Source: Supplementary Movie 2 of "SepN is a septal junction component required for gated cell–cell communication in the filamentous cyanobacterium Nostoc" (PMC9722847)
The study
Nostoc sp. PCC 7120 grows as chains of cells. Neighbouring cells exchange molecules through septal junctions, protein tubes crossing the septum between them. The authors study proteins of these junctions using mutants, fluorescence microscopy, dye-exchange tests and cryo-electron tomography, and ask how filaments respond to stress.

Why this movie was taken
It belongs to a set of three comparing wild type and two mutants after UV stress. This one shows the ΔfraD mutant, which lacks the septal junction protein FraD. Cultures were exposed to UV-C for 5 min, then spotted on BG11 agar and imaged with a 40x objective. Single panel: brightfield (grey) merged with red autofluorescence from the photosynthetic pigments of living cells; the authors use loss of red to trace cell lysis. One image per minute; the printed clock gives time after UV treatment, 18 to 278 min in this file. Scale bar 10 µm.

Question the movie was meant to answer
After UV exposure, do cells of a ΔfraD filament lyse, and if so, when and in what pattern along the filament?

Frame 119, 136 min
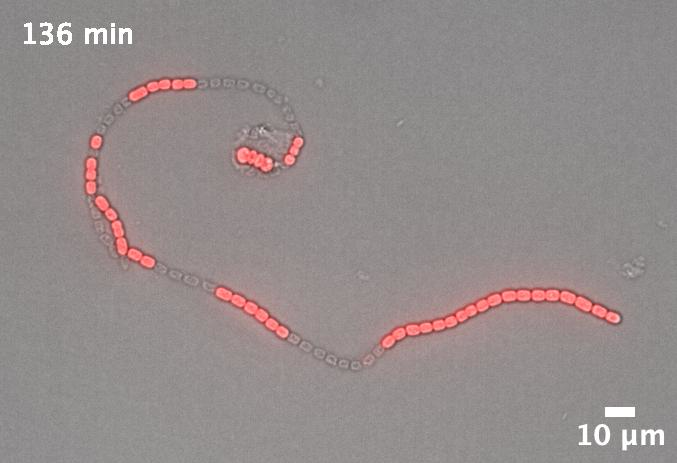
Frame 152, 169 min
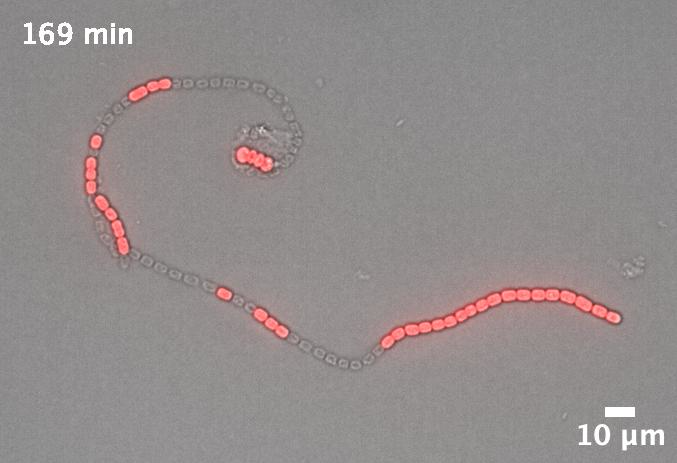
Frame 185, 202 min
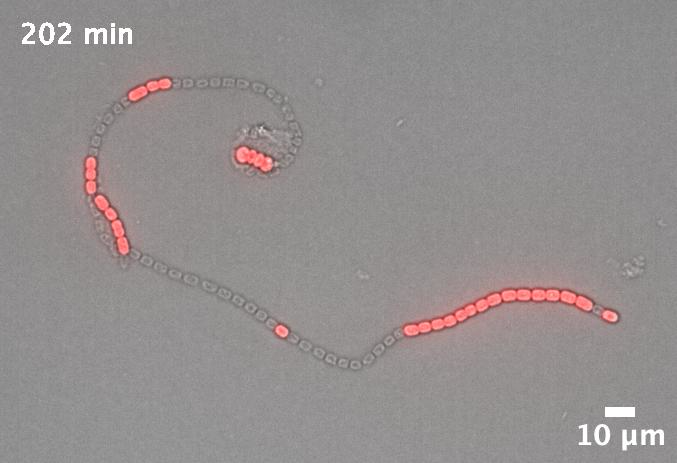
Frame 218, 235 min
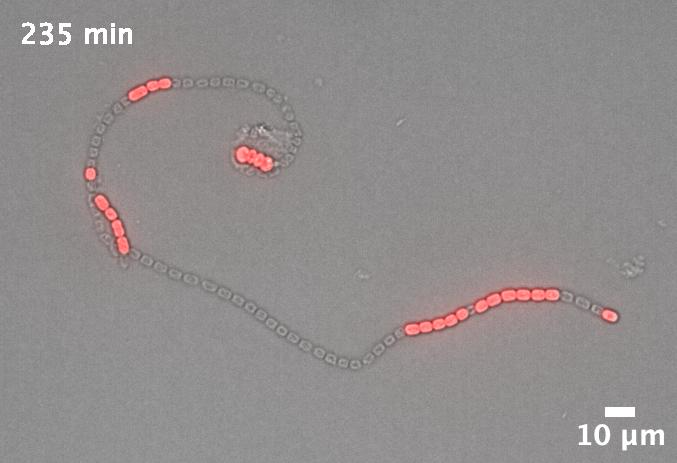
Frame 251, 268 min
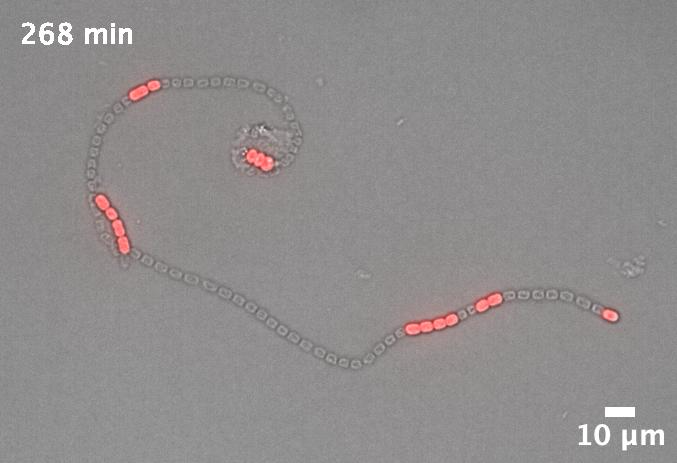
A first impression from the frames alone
Some cells survive for about an hour or more next to ghosts although their junctions supposedly cannot close. Seen: one curved-arm cell kept full pigment from about 125 to 181-186 min with ghosts on both sides. A second did so from about 218 to 263 min. The elongated curved-arm cell has bordered a ghost on one side since about 112 min and is still pigmented at 278 min. In contrast, the elongated cell near the tip and the lone cell before the bend lasted only minutes once both neighbours were dead. Established: junctions without FraD lack the normal plug and cap and lose gated closure. Inference: an open path into a lysed neighbour should quickly collapse ion gradients, so long survivors may have septa that are sealed some other way, few or no through-junctions, or strong compensating ion pumping. Some survivors may instead be depolarised but unlysed, because pigment does not report viability. The wide spread in survival suggests septa differ from one another.

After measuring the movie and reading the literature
Some mutant cells outlive their burst neighbours
In one UV-damaged filament of a mutant whose cell-to-cell channels lack normal gating, 11 of 49 inner cells that came to sit beside a burst neighbour stayed pigmented for over an hour while 13 burst within 3 minutes; why they differ was not tested, and no special seal is needed to explain the survivors.

First, the limits. Whether survivors' septa are sealed, lack junctions, or whether the cells are depolarised cannot be tested here: the movie shows neither septal structure, dye exchange nor membrane potential. There is one filament system per strain.

What is seen is solid. After UV, the lone curved-arm cell of the ΔfraD filament stood between two ghosts for 59 min, the second lone cell for 46 min, and the curved-arm remnant beside one ghost for at least 169 min. Red signal shows no visible fading before sudden loss, but much of it is clipped. The reader's short-lived counterexamples are weaker than stated: they had already bordered one ghost for 75 and about 28 min before the second neighbour burst.

Of 49 interior cells that came to border a ghost, 13 burst within 3 min and 11 lasted over an hour. A single constant risk predicts 10.3 of the latter but only 3.7 of the former. The long survivors are thus an ordinary tail; the excess is in quick collective bursting, which the authors report. After 3 min, risk is steady, though still 4.5 times that of cells with no dead neighbour, against 25.7 times during the first 3 min.

Several results count against a simple leak explanation. Wild type shows a neighbour effect too, 2.7-fold for old ghosts, although most of its junctions close after UV. In sepN- the old-ghost effect is not significant (1.9-fold, p 0.20). Regional differences in damage along the filament could add to the clustering. Long double-flanked survival also occurs in sepN- (110 min) and wild type (at least 182 min), so it is not special to ΔfraD.

The premise that every mutant junction is wide open is contradicted by the paper's own dye test: after UV about 9% of 34 ΔfraD cells exchanged nothing, 35% exchanged slowly and 15% only with one partner. The nearest earlier work found noncommunicating cells in the ΔfraC ΔfraD mutant and proposed very few nanopores; a later study measured 39% of its vegetative cells as noncommunicating. Uneven septa are therefore plausible and already known, but not shown to cause survival here.

Fig. 7a shows these survivors without measuring them; Supplementary Fig. 8a plots only counts per filament, and the review pages viewed do not discuss them. What remains new is a set of waiting times for one filament, worth repeating on the authors' 54 movies with dye exchange measured first.

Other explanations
1. Regional or cell-to-cell differences in UV damage, no septal cause (about 40% as a contributor). For: cells without dead neighbours also die over a wide span (24 events); WT shows the old-ghost effect too. Against: minute-scale runs of adjacent losses are hard to get from damage alone.
2. Few or no through-junctions at some septa from the start (about 35% as a contributor). For: fraC fraD double mutants have fewer nanopores and noncommunicating cells. Against: this paper's untreated ΔfraD gave nearly all full recovery, though n is 16; several survivors later lysed.
3. FraD-independent sealing when a neighbour bursts (about 10%). For: more slow and no-communication cells after UV; risk is lower after 3 min than during it. Against: beyond 3 min survivors do not become safer with time (k 0.96; beyond 15 min k 1.15, p 0.45), and their risk stays 4.5 times that of unflanked cells.
4. Survivors depolarised but pigmented: cannot be tested here. The movie carries no viability or potential signal.
5. Imaging artefact (under 3%). Clipping hides partial fading, not loss; drift and repeated frames do not explain it.
6. Cell length or time of onset: no correlation (rho -0.12, p 0.41; rho 0.08, p 0.59).

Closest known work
Nearest: PMC7845620 (opened). Communicating and noncommunicating cells coexist in one WT filament (10 of 20 filaments); ΔfraC ΔfraD still has noncommunicating cells, suggested to have very few nanopores. Same idea as the reader's 'few through-junctions'. Differs: double mutant, no UV, no lysis.
PMC9722847 (source, opened): same filament shown; mixed FRAP response of UV-treated ΔfraD. No per-cell survival beside ghosts.
PMC13689106 (passages opened): ΔfraC ΔfraD noncommunicating in 63% of heterocysts and 39% of vegetative cells. Differs: diazotrophic short filaments, no death.
PMC6463045 (passages opened): review proposing regulated, partly closed septa. No lysis data.
Ref. 17 (2019 tomography of ungated ΔfraD junctions) did not come up in search and is known only through the source.
Left as new: only the waiting times of 49 ghost-bordering cells in one ΔfraD filament and the two-phase risk (high for about 3 min, then steady).

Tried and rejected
- Watershed on frame 1 merged cells at the crossing; replaced by a path kymograph with brightfield septa.
- First loss-time pass misread cells dead before 57 min; fixed in a check.
- Crossing region (path 446-467) excluded; chain-end cells left out of waiting-time counts.
- Merging short sister compartments lost together: result kept (47 cells, k 0.73, p 0.008).
- Length and onset time as explanations: no correlation.
- 'Double flanking always shortens life': not kept. ΔfraD 2.56 per h from 5 events, but WT 0.15 and sepN- 0.36 from 1 event each.
- 'Neighbour effect is mutant-specific': not kept, WT ratio 2.7.
- The reader's contrast between long and minutes-only survivors: weakened by one-sided exposure of 75 and about 28 min.
- The large overlapping sepN- filaments were not segmented.

